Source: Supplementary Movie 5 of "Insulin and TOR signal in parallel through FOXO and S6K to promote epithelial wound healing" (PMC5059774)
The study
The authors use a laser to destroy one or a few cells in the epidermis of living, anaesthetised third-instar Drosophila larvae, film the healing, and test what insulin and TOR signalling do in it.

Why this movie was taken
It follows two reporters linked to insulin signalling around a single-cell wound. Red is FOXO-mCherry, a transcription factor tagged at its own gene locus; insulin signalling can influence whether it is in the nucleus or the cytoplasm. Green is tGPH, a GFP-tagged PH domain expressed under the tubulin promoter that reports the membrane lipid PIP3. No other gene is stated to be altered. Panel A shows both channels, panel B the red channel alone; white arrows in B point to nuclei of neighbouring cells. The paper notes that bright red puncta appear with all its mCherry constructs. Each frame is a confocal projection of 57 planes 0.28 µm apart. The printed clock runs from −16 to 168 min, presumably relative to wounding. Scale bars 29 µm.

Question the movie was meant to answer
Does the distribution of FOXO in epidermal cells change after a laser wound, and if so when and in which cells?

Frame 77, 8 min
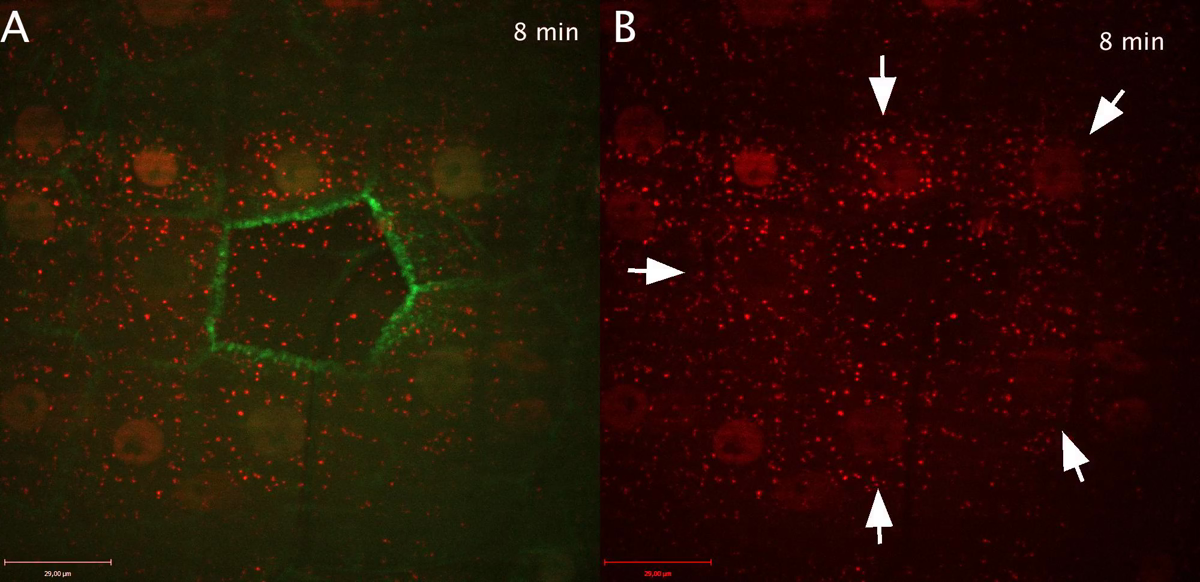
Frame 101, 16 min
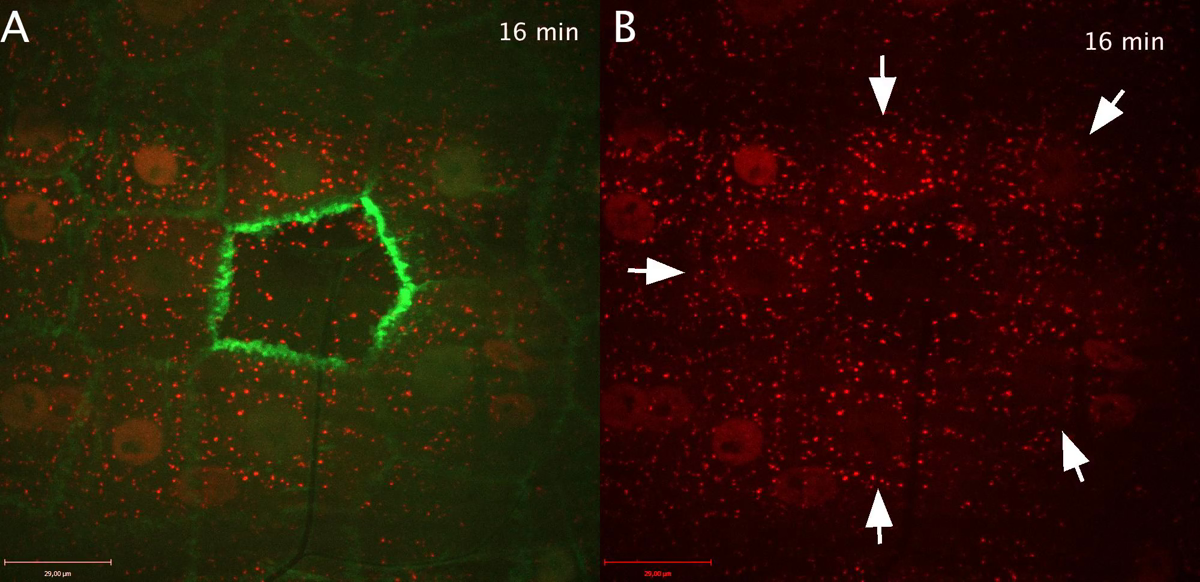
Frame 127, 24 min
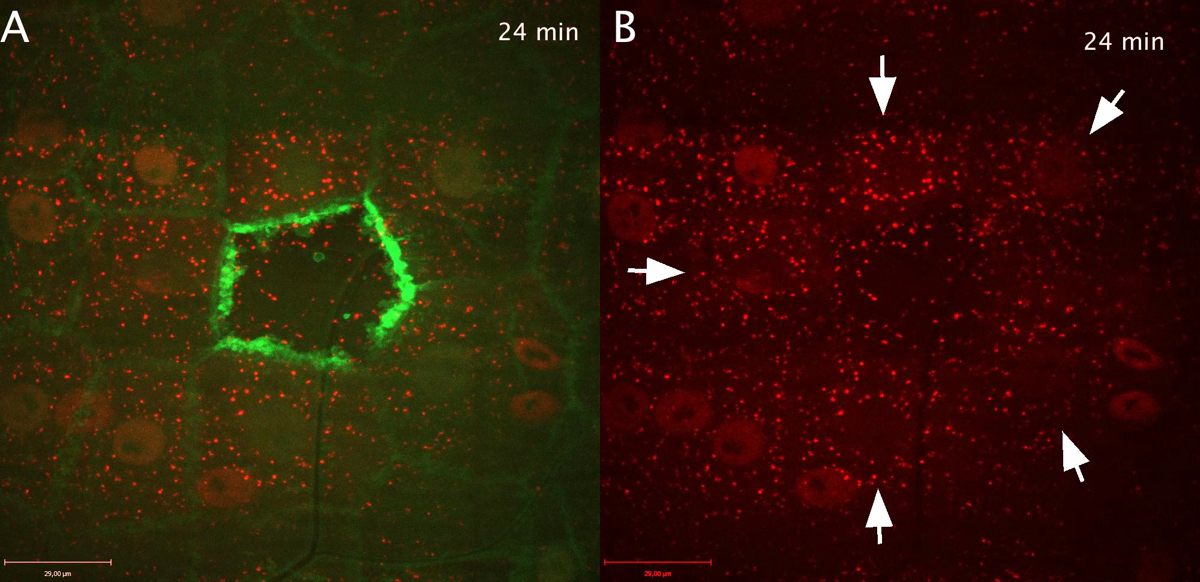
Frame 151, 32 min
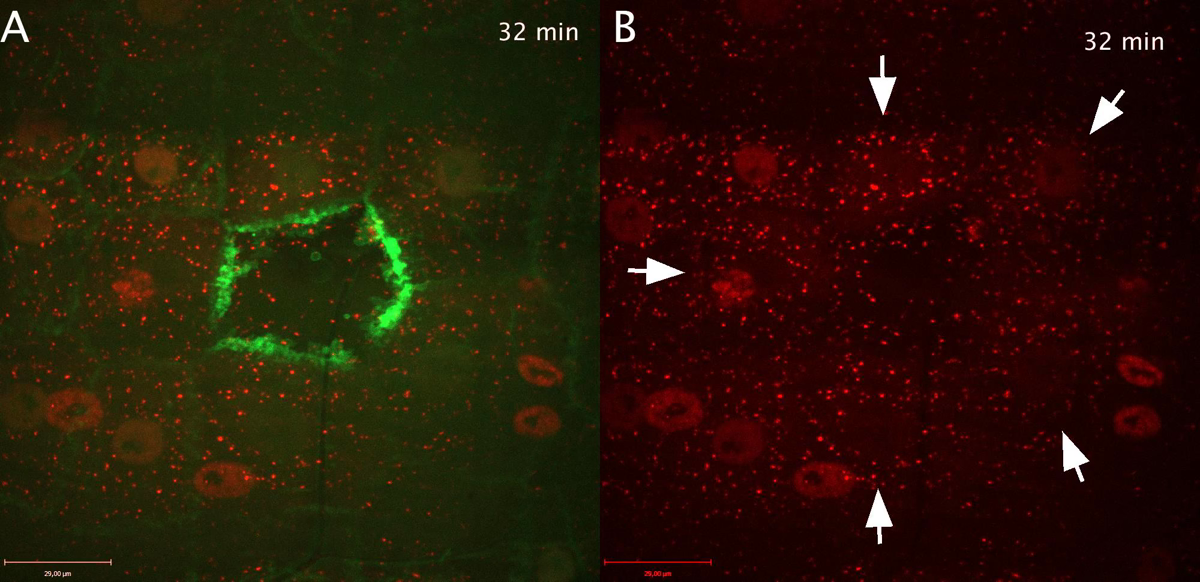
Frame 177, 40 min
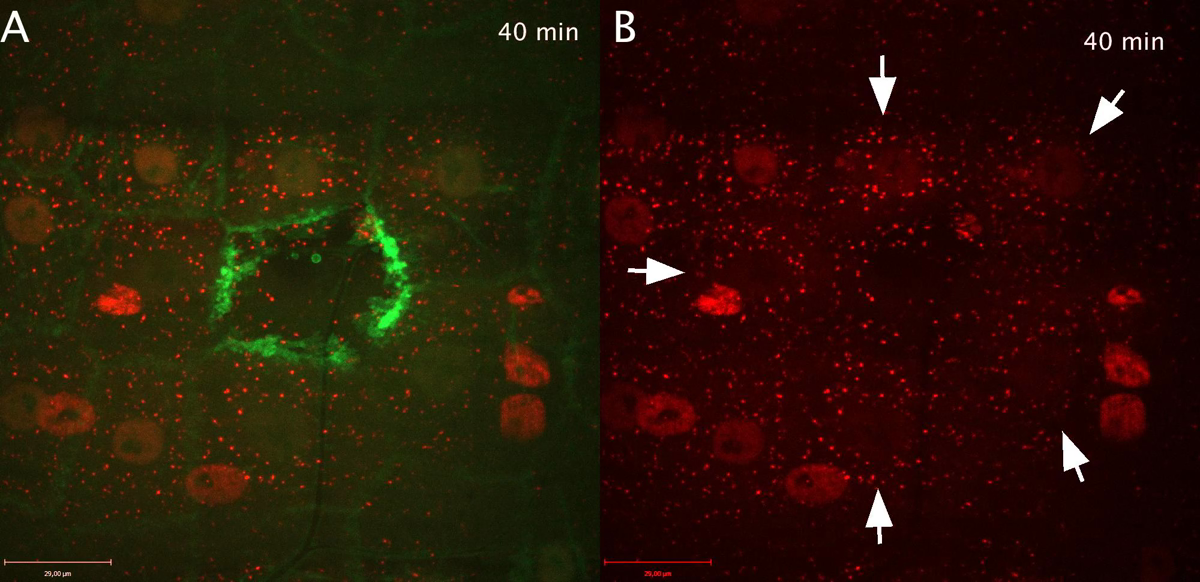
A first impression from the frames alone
Each bordering cell seems to end its response on its own schedule: FOXO returns roughly in the order in which the cells' edges lose tGPH. Seen: all five nuclei lose FOXO by the same 8 min time point, but regain it at different times: upper about 40-56 min, upper-right 64, lower-right and left about 80, lower 96. The upper edge loses tGPH first, the right edge fades around 64-80 min, and the left mesh and lower margin last longest. Inference: onset is shared, but termination looks cell-autonomous and tied to each cell's own membrane PIP3 rather than to a sheet-wide or humoral insulin signal. Five cells in one wound, with focus drift, make this suggestive only.

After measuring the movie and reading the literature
Wound-edge cells recover FOXO at different times
After a neighbour is killed, fly skin cells push the insulin-controlled protein FOXO out of their nuclei almost together but take it back at different times, and this one wound cannot show whether each cell's timing follows the fading membrane signal at its own edge.

The test this idea most needs, switching off PI3K in one bordering cell, cannot be run here, and no second movie carries both reporters. So the proposed link between a cell's edge and its own nucleus rests on five cells in one wound.

When one larval epidermal cell is killed, its neighbours put PIP3 on the membrane facing the hole and move FOXO out of their nuclei. The first reader proposed that this starts together but ends cell by cell, in the order in which each edge loses the PIP3 reporter.

The shared start holds in 5 of 5 bordering cells at 8 min sampling. Three of three non-bordering nuclei dim too, so part of the fall is not specific to the margin.

The staggered end is real but less orderly than described. One cell of five, the upper, leads under own-range scaling. The reader's second cell, upper-right, looked early because it lies in a bright band and never emptied; scaled to its own range it reaches half-return last. The best support is Movie 8B, with overexpressed FOXO-GFP: six of six scored neighbours return at times spread from about 36 to 124 min, stably across mask sizes. Bright and empty nuclei share the same image, so global focus or bleaching cannot explain it. Without a wound, nuclear entry after mounting finishes within about 6 min.

The edge link is unresolved. tGPH halves at 31 min on the upper edge, then lower 44, lower-right 51, upper-right 55, left 58. The reader's FOXO times do not follow this (rho 0.21). The 25% point does (rho 1.00, p 0.008), half-return does not significantly (rho 0.67, p 0.13), and without the upper cell the noise interval includes zero. Two results weigh against it: Movie 4 shows little stagger in edge loss, and in the paper's FOXO-overexpressing larvae mean edge PIP3 is still rising at 50 min, when two neighbours in Movie 8B already have FOXO back. tGPH also marks folded lamellipodia. A shared hormone acting on unequally sensitive cells would also give a staggered end.

The paper reports fading tGPH and gradual FOXO return, but quantifies one cell and skips 40-88 min in its stills. Fig. 6b shows asynchrony without comment; Figs 8 and 9 do not address return. Cell-to-cell variation in PI3K-FOXO signalling is familiar in culture. My searches found no report of staggered FOXO return around a wound.

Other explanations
1. Unequal optical brightness makes bright nuclei appear first. FOR: the reader's two earliest cells lie in the bright band and upper-right drops to last after scaling. AGAINST: upper still leads after scaling; in Movie 8B return does not follow pre-wound ratio in a simple way and spreads widely. It explains much of the reader's order (about 0.7), not the asynchrony itself (about 0.1).
2. Common focus changes time the later returns. FOR: an inner non-bordering nucleus dips at 72 and 88 min and rises 37 to 64 between 88 and 96 min along with the bordering cells. AGAINST: dividing by this common mode leaves upper before left. Contributing about 0.5; sole cause about 0.1.
3. Edge loss and FOXO return both follow local wound geometry without one causing the other. Not excluded; about 0.35.
4. tGPH edge brightness reports folded lamellipodial membrane as well as PIP3. FOR: the source's own Supplementary Fig. 3A uses tGPH to mark membrane and shows it filling the lamellipodia. No inert membrane marker in Movie 5. Not excluded.
5. FOXO return is imaging stress overtaking a fading signal (mounting and imaging drive FOXO into nuclei: a check, Movie 8A), with cells differing in stress response. Not excluded.
6. A sheet-wide or humoral signal with cell-specific sensitivity also gives shared exit and staggered return. Not excluded.

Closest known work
PMC5059774 (source, opened): nearest. Same wound and reporters, shared exit and later return, asynchrony visible but unremarked in Fig. 6b. Left as new: per-cell return times and their comparison with each cell's edge tGPH.
PMC11791070 (opened in passages): PIP3 and FOXO-based reporters in cultured human cells, single-cell trajectories; cites cellular heterogeneity as the rule. The two reporters could not be followed together there; no wound.
PMC3508424 (abstract only, not opened): heterogeneous AKT kinetics in individual cultured cells attributed to protein concentration.
PMC6220176 (abstract only, not opened): local protrusions trigger ERK pulses through Ras and PI3K; different readout.
PMC6352908 (larval wound review, abstract only, not opened): nothing on FOXO timing in the part shown.

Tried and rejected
- Absolute and pre-wound-relative thresholds: reproduce the reader's order except for upper-right, but confounded by brightness.
- Five mask settings in Movie 5: same broad result; half-return rho 0.5-0.8. Three in Movie 8B: stable.
- Dividing red by mean nuclear tGPH contrast: upper still leads among the three cells that fully emptied and the lower pair, while upper-right keeps residual signal throughout.
- Common-mode correction from three non-bordering nuclei: noisy, upper still leads left.
- Movie 4 angular sectors: tGPH half-loss falls within time indices 14-17, relatively less staggered than Movie 5, so staggered edge loss is not clearly repeated; sectors not matched to cells.
- Late sector tGPH (after about 88 min) cannot be assigned to cells because the plug merges.

